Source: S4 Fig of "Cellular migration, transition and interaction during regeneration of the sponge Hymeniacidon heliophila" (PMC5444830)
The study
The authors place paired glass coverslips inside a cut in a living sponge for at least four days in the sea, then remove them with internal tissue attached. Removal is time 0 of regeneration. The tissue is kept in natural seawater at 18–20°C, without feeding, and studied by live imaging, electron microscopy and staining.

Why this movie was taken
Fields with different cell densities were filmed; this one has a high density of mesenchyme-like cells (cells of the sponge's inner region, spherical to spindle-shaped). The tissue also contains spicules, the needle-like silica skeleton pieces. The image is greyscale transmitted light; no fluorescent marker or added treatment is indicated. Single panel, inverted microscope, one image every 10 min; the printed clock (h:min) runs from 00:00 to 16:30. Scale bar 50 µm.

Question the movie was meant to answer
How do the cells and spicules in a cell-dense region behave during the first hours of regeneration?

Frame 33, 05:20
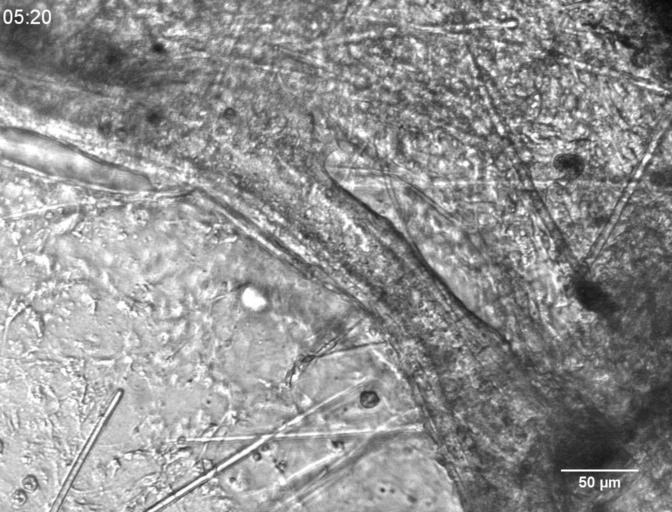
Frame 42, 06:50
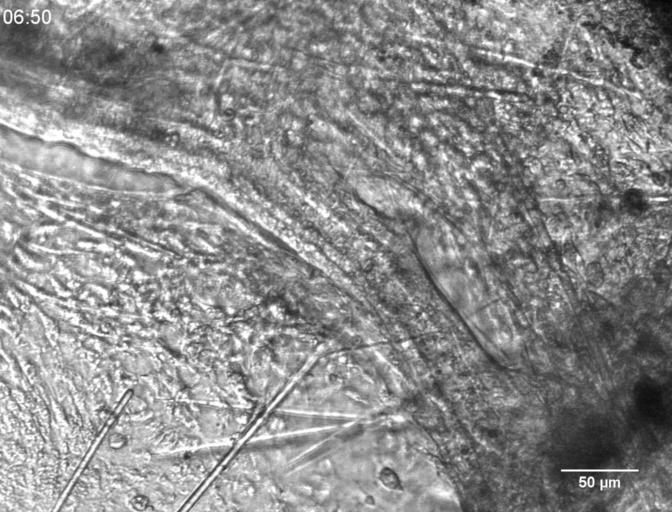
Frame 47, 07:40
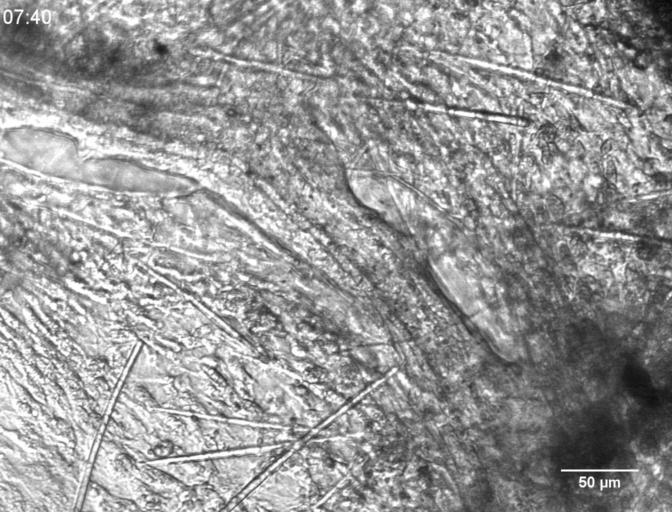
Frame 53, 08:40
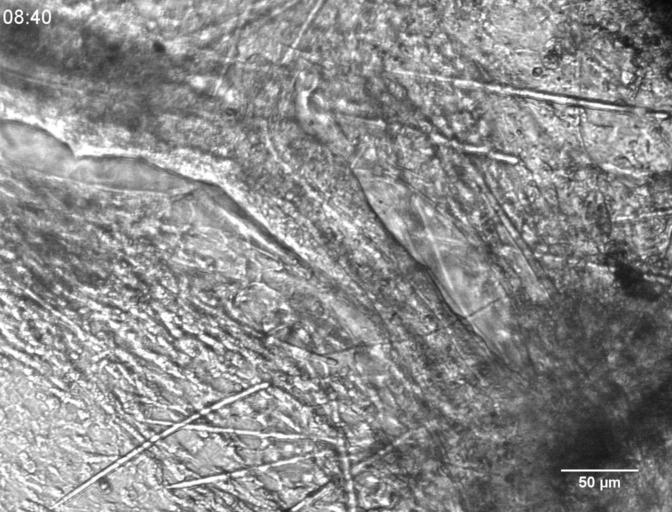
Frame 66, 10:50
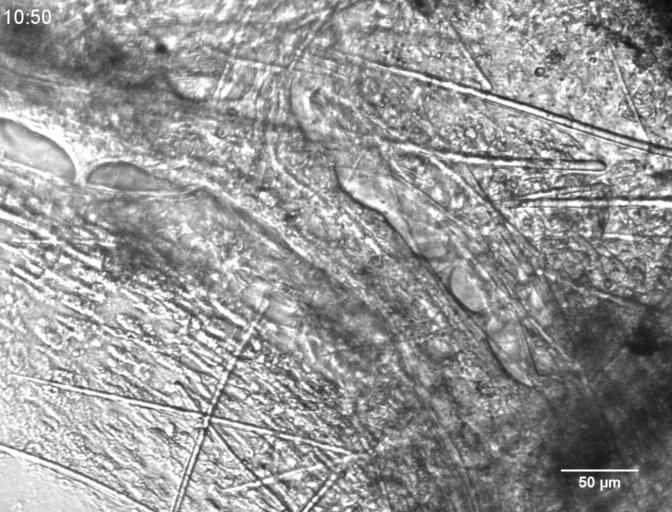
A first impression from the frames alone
The spicules change from crossing at many angles to a nearly parallel array. Seen: until about 05:30 spicules cross steeply and form a V. From about 07:00 most long ones lie at similar shallow angles, and after brief steep crossings at 08:50-09:50 they remain a loose parallel set from 10:20 to the end. Cell streams become aligned on the other side of the cord at about the same time. Inference: uneven local pulls may add up to skeletal order, with cells and spicules aligning each other as in an active nematic. Spicules leaving the focal plane could produce part of this.

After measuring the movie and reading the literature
Apparent spicule ordering mostly reflects two lost spicules
In regenerating sponge tissue the needle-like skeleton pieces seem to swing from crossing to parallel, but most of the measured change comes from two needles that turned steep and then left view or dimmed, with only a small, unexplained narrowing among the rest.

The deciding test, a z-stack, cannot be run: this movie has one focal plane. What follows concerns three to five long spicules per frame in one movie.

The first reader saw far-side spicules go from crossing to parallel and suggested that cells and spicules order each other. Half of that is seen. Order among long lines is 0.91-0.94 late, against 0.50 in frames 9-38. But it begins at 0.83, so this is a dip and recovery.

Two spicules make most of the dip. A starts shallow, passes vertical by frame 14, reaches about -120 deg at frame 34 and leaves at the right edge. B turns from shallow to -75 deg by frame 34, then dims. Both turned towards crossing, not alignment. Leaving both out lifts 18 of 24 low-order frames above 0.8. Mean order rises from 0.50 to 0.89, against 0.57 when the same number of lines is removed at random.

Several results limit this. Six of 24 frames are not rescued. Removing deviant lines always raises order. With three or more lines left, order reaches 0.81, below the late level. Most important, shallow lines narrow from a range of 44 deg, then 21, to 8, and end at 14-15 deg. So some real turning may have occurred; my earlier view that nothing converged was too strong. Steep lines persist but become rarer: 23 of 30 frames early, 13 of 16 in frames 51-66, 14 of 33 after that.

The proposed mechanism does not fit well. Near-side cells align strongly, from 0.06 to 0.43, overlapping the spicule change in time. But far-side cells, beside these spicules, stay weakly ordered until about frame 70 and later lie roughly 20-45 deg away from the two long spicules. Rods in a published active nematic stay parallel to the local director. Which of cells or spicules leads was not tested.

The strong ordering repeats in 0 of 2 testable movies. S3 falls; S5 rises moderately, to about 0.6, and keeps crossing spicules in two planes that show different ones.

The source paper already shows spicules aligning in the stream on the other side of the cord (Fig 8) and parallel bundles at time 0, without angles.

My reading, at about 70%: the apparent ordering mainly reflects which few spicules remain in field and focus. Why A and B turned is untested; carriage by tissue flow is an inference. Low priority.

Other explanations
1. Partial turning of the spicules by tissue tension or flow (about 20%). For: the shallow range narrows to 8-15 deg and upper long lines drift clockwise from +17 to about -15 to -22 deg (identity across frames 25-45 not certain). Against: A and B turned away from the rest (2 of 2 large rotations), A while a neighbour stayed at +10 to +17 deg; the range widens again after frame 66.
2. Mutual cell-spicule alignment, active-nematic style (about 5%). For: near-side cell order rises from about frame 36-41, overlapping the S rise, and far-side cell order rises weakly after frame 70. Against: far-side cells stay weakly ordered (0.03-0.13) when S jumps; from frame 80 cells lie near -42 to -53 deg and the two long spicules at -8 to -24 deg, an offset of roughly 20-45 deg. Which leads was not tested formally.
3. Focus loss alone (about 3%). For: B dims from frame 41; S5 shows different spicules in its two planes. Against: A leaves sideways.
4. Chance with 3-5 lines (about 2%). For: null in a check. Against: lasts 50 frames, though frames are not independent.

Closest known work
Nearest opened: PMC5444830 (source; passages and Figs 2, 3, 7-11): same movie, spicule alignment inside the near-side stream; no angles, not the far side. What is left as new is only the angle record for a few far-side spicules. PMC13582140 (opened, passages): same species and microexplant model, aligned ectosomal spicules at later stages and a 'putative region with collective cell migration and oriented spicules' in SEM; no live rotation in the passages read. PMC13044720 (opened, passages): rods near an active nematic film keep parallel to its director; here spicules and cells differ by roughly 20-45 deg late. PMC6322483 (abstract opening only): freshwater sponge skeleton formation, not a test. No paper on spicule transport by cells was found in five searches.

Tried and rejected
My first claim that the surviving spicules did not converge at all was dropped: shallow lines do narrow. Counting all short detections was noisy because cell streaks are picked up. Steep-filter maximum did not separate B from streaks. Automatic tracks jumped identity near frames 25-45 and for track R, so frame sheets were also used. Stage drift rejected. S2, S6, S8-S10 not opened.

